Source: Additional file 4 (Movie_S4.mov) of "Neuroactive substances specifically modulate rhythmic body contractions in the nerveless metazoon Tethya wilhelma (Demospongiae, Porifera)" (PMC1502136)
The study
Sponges have no nerves or muscles, yet this species contracts and expands its whole body in an endogenous rhythm. The authors add substances known as chemical messengers, agonists or antagonists in animals with nervous systems to the seawater around living sponges, film them by time lapse, and measure the projected body area.

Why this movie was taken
It is the glycine test on one specimen, before and during application. The sponge sits in a 250 ml aerated seawater reactor; glycine is injected into the circulating water, not directly at the sponge, to a final 1.3 mM, during an expanded phase between two contractions. The label "1.3 mM L-glycine" marks the application period. Single greyscale view with flash lighting: whitish sponge, black background, no stain or fluorescent marker. The printed clock runs from 0 to 378 min, about 3 min per frame. Scale bar 5 mm.

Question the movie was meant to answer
Does adding glycine change the sponge's body shape, size or contraction behaviour, and if so, how, where on the body and when?

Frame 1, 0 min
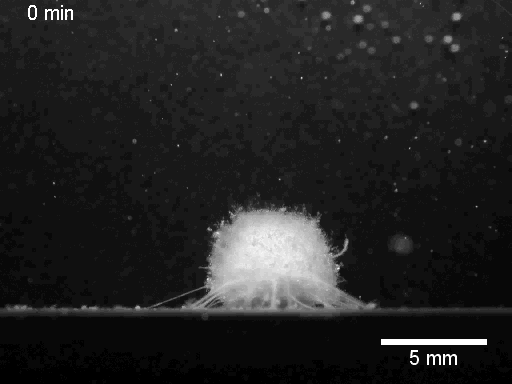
The animal is a small globular sponge that moves its whole body without nerves or muscles. Siliceous spicules, bundled radially in *Tethya*, support tissue threaded by canals. In sponges generally, choanocyte flagella draw water through small pores and expel it through an osculum. Work on this species names the endopinacocytes, the flat epithelial cells lining the canals, as the main effectors of contraction, and reports that the canal lumen almost disappears as they shorten (PMC4237394). Water is then squeezed out and the body shrinks; reopening and refilling the canals expands it again. Coordinating this across millimetres without synapses probably relies on diffusible messengers and cell-to-cell or mechanical spread. Glycine in the seawater will test whether the cells sense an amino acid that acts as a transmitter in nervous systems.

No glycine label is present, so this is the untreated baseline. The body, about 6 mm wide and nearly 5 mm high, is broad, with a flattened top and a rough surface where spicule tips and small projections probably emerge. Tissue strands run from its lower flank to the substrate, anchoring it. One curved, free extension about 1 mm long projects from its side; it is probably one of the filamentous body extensions of this species, spicule bundles covered by a thin tissue layer (PMC2749020). The broad outline is compatible with an expanded body, but only later frames can establish its phase in the rhythm. No osculum can be identified with confidence.

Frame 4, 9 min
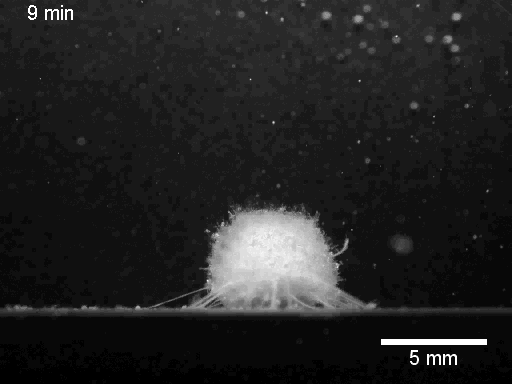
The sponge holds its size through these nine untreated minutes. Its flattened top, flanks and basal strands keep the same outline, with no narrowing or local indentation beyond frame-to-frame variation. The pinacocytes are therefore producing no net shortening large enough to shrink the body, and the canals are probably staying open at a roughly constant volume. Pumping by the choanocytes may well continue, since steady inflow and outflow leave body size unchanged, but this view cannot show it.

The steady outline fits a plateau between contractions. It still does not prove full expansion, because slow filling over a few minutes could be too small to see. The free extension on the flank bends very slightly, which water movement could explain as easily as active tissue. With no glycine label yet, this stability is useful baseline: a later change in size would have to be judged against both it and the animal's own rhythm.

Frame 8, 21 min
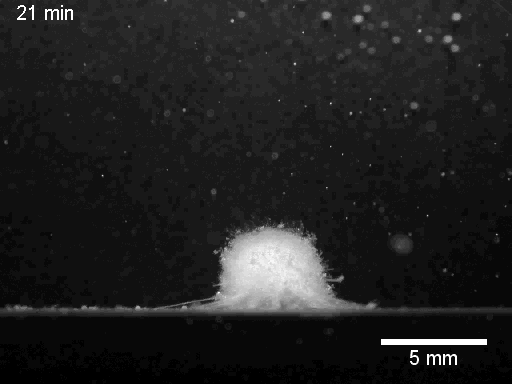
The sponge is now contracting spontaneously: no glycine label has appeared, so this belongs to its own rhythm. It was almost unchanged at 12 min. By 15 min its top had dropped and rounded while its base settled toward the substrate, and most of the narrowing followed by 21 min. Width has fallen from about 6 to 5 mm and height from nearly 5 to 4 mm, roughly 30% of the projected area. This shows that the earlier plateau was an expanded phase.

Pinacocytes are probably shortening along the canals as well as the surface, expelling water from the aquiferous system. Tissue loss could not shrink the body this fast. Both flanks move inward within the 3-min sampling, so the signal reaches much of the body, but no starting point can be resolved. The basal strands flatten as the body sinks; whether they pull actively or are carried passively is unclear. The side extension also descends and straightens.

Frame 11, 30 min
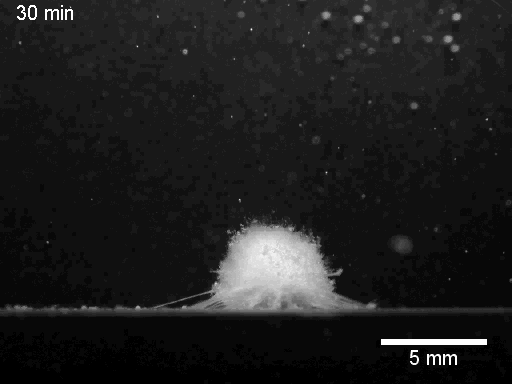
The sponge passes its most contracted point at about 24 min, having lost roughly a third of its projected area, and begins to relax, with its lower part leading. By 24 min the shoulder opposite the side extension has drawn in further, and the flat-topped block is becoming a dome that tapers upward. From 24 to 30 min the lower flanks move outward by about 0.3 mm, the lower body lifts from the substrate and gaps reopen between the basal strands. The upper body widens by only about 0.1 mm, while the top is carried up by about 0.2 mm. The strand on one flank runs more steeply to its anchor, and the side extension rises.

Pinacocytes around the lower canals may be relaxing and letting them refill while those above remain shortened. Water displaced downward inside the body could contribute, but the projected area has already regained nearly a fifth of its loss, so some water is probably entering from outside. Either way, the regions relax at different rates, which suggests local differences in timing. Recovery is slower than the collapse. With no glycine label yet, this uneven shape belongs to the untreated cycle.

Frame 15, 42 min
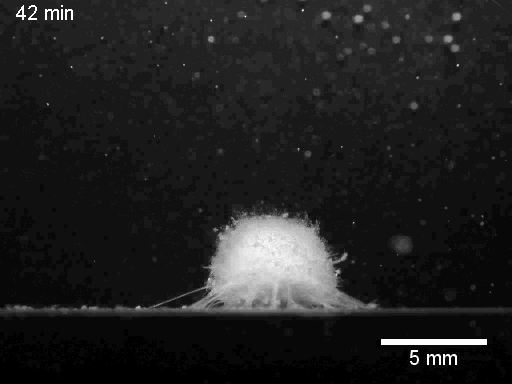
The sponge is now clearly re-expanding, in its upper part as well as its lower. Between 30 and 42 min the top rises by about 0.4 mm and both flanks move outward in small, steady steps, so the tapered dome becomes broader-shouldered. Because the whole outline grows, water shifting downward inside the body no longer suffices as an explanation: the canals must be taking in water from outside.

The pinacocytes are probably relaxing throughout the body. With no muscles to pull the canals open, refilling probably depends on choanocyte pumping and elastic recoil of the spicule-and-collagen framework. That would fit a recovery slower than the collapse, and after 12 min the body is still lower than its 0-min height of nearly 5 mm.

The underside lifts further, and the basal strands stand out separately with wider gaps while their outer anchors stay put, so they are being drawn up or extended with the body. The side extension rises with its flank. No glycine label has appeared, so this is the animal's own recovery.

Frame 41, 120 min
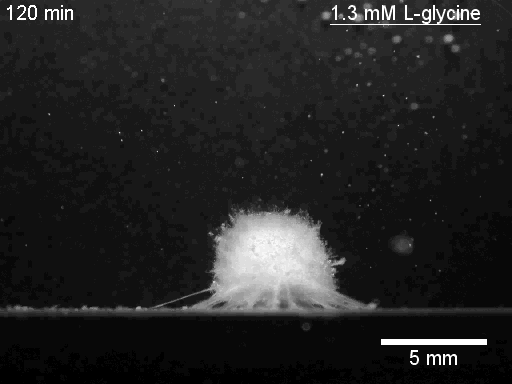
The sponge refills completely before glycine arrives, then starts contracting within about 3 min of its addition. From 42 min the body keeps growing and levels off from about 60 min, slightly larger than at 0 min. The glycine label first appears at 72 min, with the body still fully expanded. By 75 min the top has dropped about 0.4 mm, the flanks have drawn in and the projected area is 14% smaller. It pauses until 78 min and then shrinks on, closing the basal gaps, to a minimum near 87 min at about 36% below the 72-min area. Its depth and minimum size resemble those of the untreated contraction, so the pinacocytes can still shorten fully.

This onset is more abrupt than the untreated one, which began with a slight shrinkage. Glycine probably triggered or advanced the contraction; disturbance from the injection, or a coincident endogenous contraction, could also explain it. The interval between the two minima is about 63 min.

The underside lifts first again, then the dome broadens until 117-120 min, as canals probably refill. The sponge stops about 11% short of its 72-min area, so refilling is incomplete or is about to be cut short.

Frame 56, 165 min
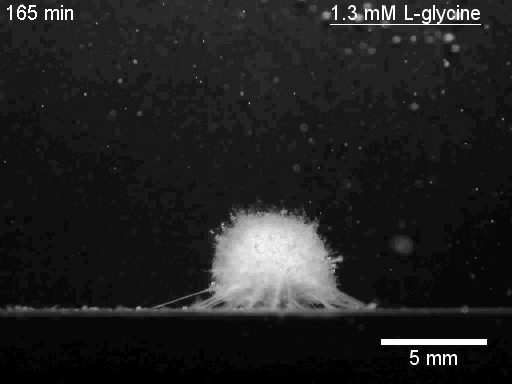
The sponge contracts and re-expands once more in glycine, so the pinacocytes keep their ability to shorten and relax after more than 80 min of exposure. It starts straight from its 120-min size, without an expanded plateau: slight shrinkage by 126 min deepens by 135 min, when the top has dropped about 0.6 mm and both the upper and lower flanks have drawn in nearly together. The underside settles last, closing the basal gaps and carrying down the side extension by 138-141 min, when the body is smallest, about 29% below its 120-min area. The late settling may mean that the strands resist being flattened, or that the lowest tissue receives the signal late.

By 144 min the body is already growing, and the gaps reopen by 150 min. Canals probably refill as it broadens, and by 165 min it is back near its 120-min size, with a rounder top.

The two minima in glycine are about 54 min apart, compared with about 63 min between the untreated minimum and the first in glycine. Glycine may be quickening the rhythm, but one interval cannot rule out natural variation. The expanded size has not fallen since 120 min, yet it stays about 11% below its value when glycine was added.

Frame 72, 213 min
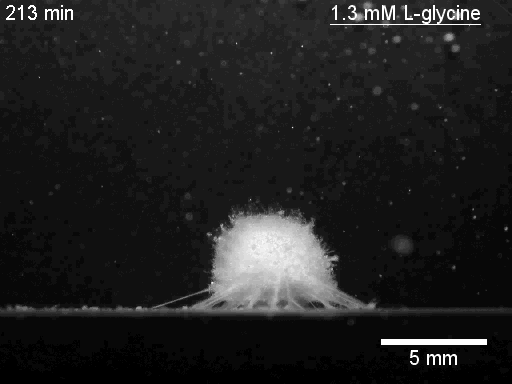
The sponge completes a third contraction and recovery in glycine, so more than two hours of exposure have not stopped its pinacocytes from shortening or its canals from refilling. The body stays broad until about 171 min. The shoulder opposite the side extension then draws in first, reaching half its fall at about 177 min; the other shoulder follows about 2 min later, and the lower flank beneath the side extension about 4 min later. At 180-183 min the basal gaps are still wide open, so the upper body shrinks while the underside stays raised. By 186-189 min it has settled onto flattened strands, about 5 mm wide with the top about 0.6 mm lower.

The untreated contraction ran almost in step across these regions. This spread of a few minutes suggests a signal crossing from one upper side to the opposite lower side, although the strands may also delay the settling.

By 198 min the base has lifted, and by 213 min the body nearly regains its 165-min size, with the extension-side shoulder still drawn in. The area fell about 26%, less than the 36% of the first contraction in glycine. The minimum comes about 48 min after the last. Intervals of about 63, 54 and 48 min strengthen the case for a quicker rhythm.

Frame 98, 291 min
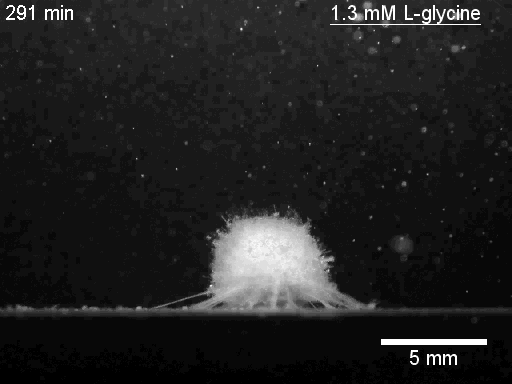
The sponge contracts twice in this interval, so after more than three hours in glycine the rhythm is neither blocked nor locked in a contracted state. The first contraction starts soon after 213 min and reaches its minimum near 228-231 min, with the basal gaps open until 225 min; the body has refilled by about 250 min. The second begins at 255 min and is smallest near 270-273 min. With the previous minimum at about 189 min, both intervals are close to 42 min, shorter than those before, which supports a quickened rhythm.

The contractions are also becoming shallower: projected area falls about 22% and then 15%. The contracted body stays larger and the expanded body slightly smaller than in earlier cycles.

The regions now act out of step. In the second contraction the shoulder opposite the side extension reaches half its fall near 257 min, the other shoulder about 4 min later and the lower flank beneath the extension near 264 min. By 270 min, as that flank approaches its narrowest, the lower flank on the leading side bulges out again. Water pushed from one side to the other, or early relaxation of the leading side, could explain this. Such staggering would lower the whole-body amplitude even if local pinacocytes still shorten strongly.

The underside settles last, by 270 min, and has lifted again by 291 min.

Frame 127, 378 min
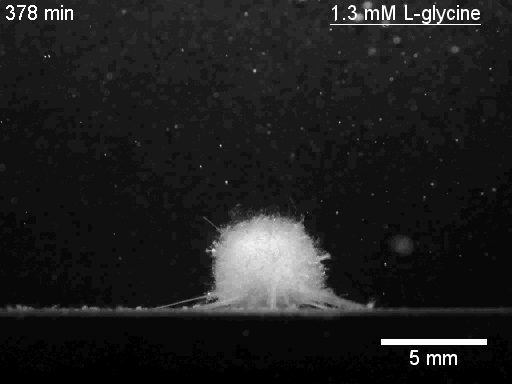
The sponge is still contracting after five hours in glycine, but each whole-body contraction is now small and staggered. It contracts at about 294-306 min, refills by 324-327 min, contracts again to a minimum near 345 min and refills by about 369 min. The area falls only about 13-14% each time, well under half the depth of the first contraction in glycine, and the minima come about 35-40 min apart.

The shoulder opposite the side extension leads both times, clearly in the first: it reaches half its fall near 297 min, about 6 min before the lower flank beneath the extension. The basal gaps stay wide open until 303 min in the first and 345 min in the second, so the pinacocytes of the upper body are probably shortening while the base stays raised. In the second the gaps never close fully at the minimum.

After 369 min another contraction begins, with the order changed: the base and the extension-side flank sink and narrow first, while the top has barely dropped. By 378 min the area is about 8% down. The route of contraction is therefore not fixed.

On the opposite shoulder a fine filament lengthens from about 0.5 mm at 291 min to about 1 mm at 378 min, probably a growing body extension. Even the fuller body at 369 min is about 15% below its size when glycine was added, perhaps because frequent contractions leave less time to refill.

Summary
*Tethya wilhelma* moves without nerves or muscles. Its endopinacocytes shorten, nearly closing the canals and expelling water; elastic recoil of the matrix and then choanocyte pumping are thought to refill them (PMC4237394). The untreated sponge began contracting at about 12 min, lost about a third of its projected area by 24 min, and recovered more slowly to an expanded plateau at 60-72 min. Glycine was labelled from 72 min. By 75 min the area had already dropped 14%, and a full contraction followed, deepest near 87 min. Contractions then continued without a long plateau, with minima near 87, 141, 189, 231, 271, 306 and 345 min, and another began after 369 min. Each became shallower: the area fell about 36, 29, 26, 22, 15, 14 and 13%. Expanded size settled 11-17% below its 72-min value, and the contracted body stayed progressively larger. From about 177 min the regions contracted out of step, usually starting at the shoulder opposite the side extension.

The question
Largely answered for this specimen. During glycine the rhythm quickened and the contractions weakened, while contraction and recovery persisted. Intervals between minima were about 63 min (spanning the addition), then 54, 48, 42, 40, 35 and 39 min (3-min sampling). The companion cAMP movie shows what appears to be the same animal beforehand, with the same strands and side extension. Its three intervals before cAMP were about 96-117 min and its contractions were about a third deep, so the glycine intervals lie well outside its usual range. An untreated stretch of another specimen (nicotine movie) gave 90-105 min. The contraction within 3 min of the label was probably triggered or advanced by glycine. Handling remains possible: adding cAMP to this animal caused no contraction for about 20 min, but a sudden 8% shrinkage came as that label ended. One specimen, earlier cAMP exposure, no vehicle control and no washout leave causation likely rather than proven.

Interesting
1. Contractions start before the sponge regains its full size, and the plateau vanishes. The trigger therefore probably does not require full refilling; glycine might shorten a recovery period in the contractile cells. Fairly sure of the pattern, moderately of the cause. Test with long baselines, graded doses, washout, a vehicle control and simultaneous measurement of canal volume and outflow.

2. Amplitude falls as the regions lose step. Untreated, all parts reached half their fall within about 2 min; by 255-306 min the shoulder opposite the side extension led the lower flank beneath the extension by about 6-7 min, and at 270 min one flank bulged out while the other narrowed. Contraction waves are known in this species (PMC4237394). Weak whole-body contractions may thus partly be strong local ones that do not coincide, although shorter refilling and strands resisting descent would also contribute. The timing is fairly sure, its cause uncertain. Test by multi-angle regional tracking, calcium imaging if feasible, and cutting strands.

3. The sponge remodels its surface extensions over hours. The curved flank extension shrinks from about 1 mm at 0 min to a stub of about 0.5 mm by 213 min, while a fine filament on the opposite shoulder lengthens to about 1 mm by 378 min. In the cAMP movie the flank extension was a filament several millimetres long that had already shortened to a curved stub, so glycine did not start its retraction. Spicule-bearing filaments are normal in this species, and some grow into stalked buds (PMC2749020). Moderately sure that this is remodelling; its function is unknown. Test with high-magnification stereo imaging and membrane labelling, with and without glycine.

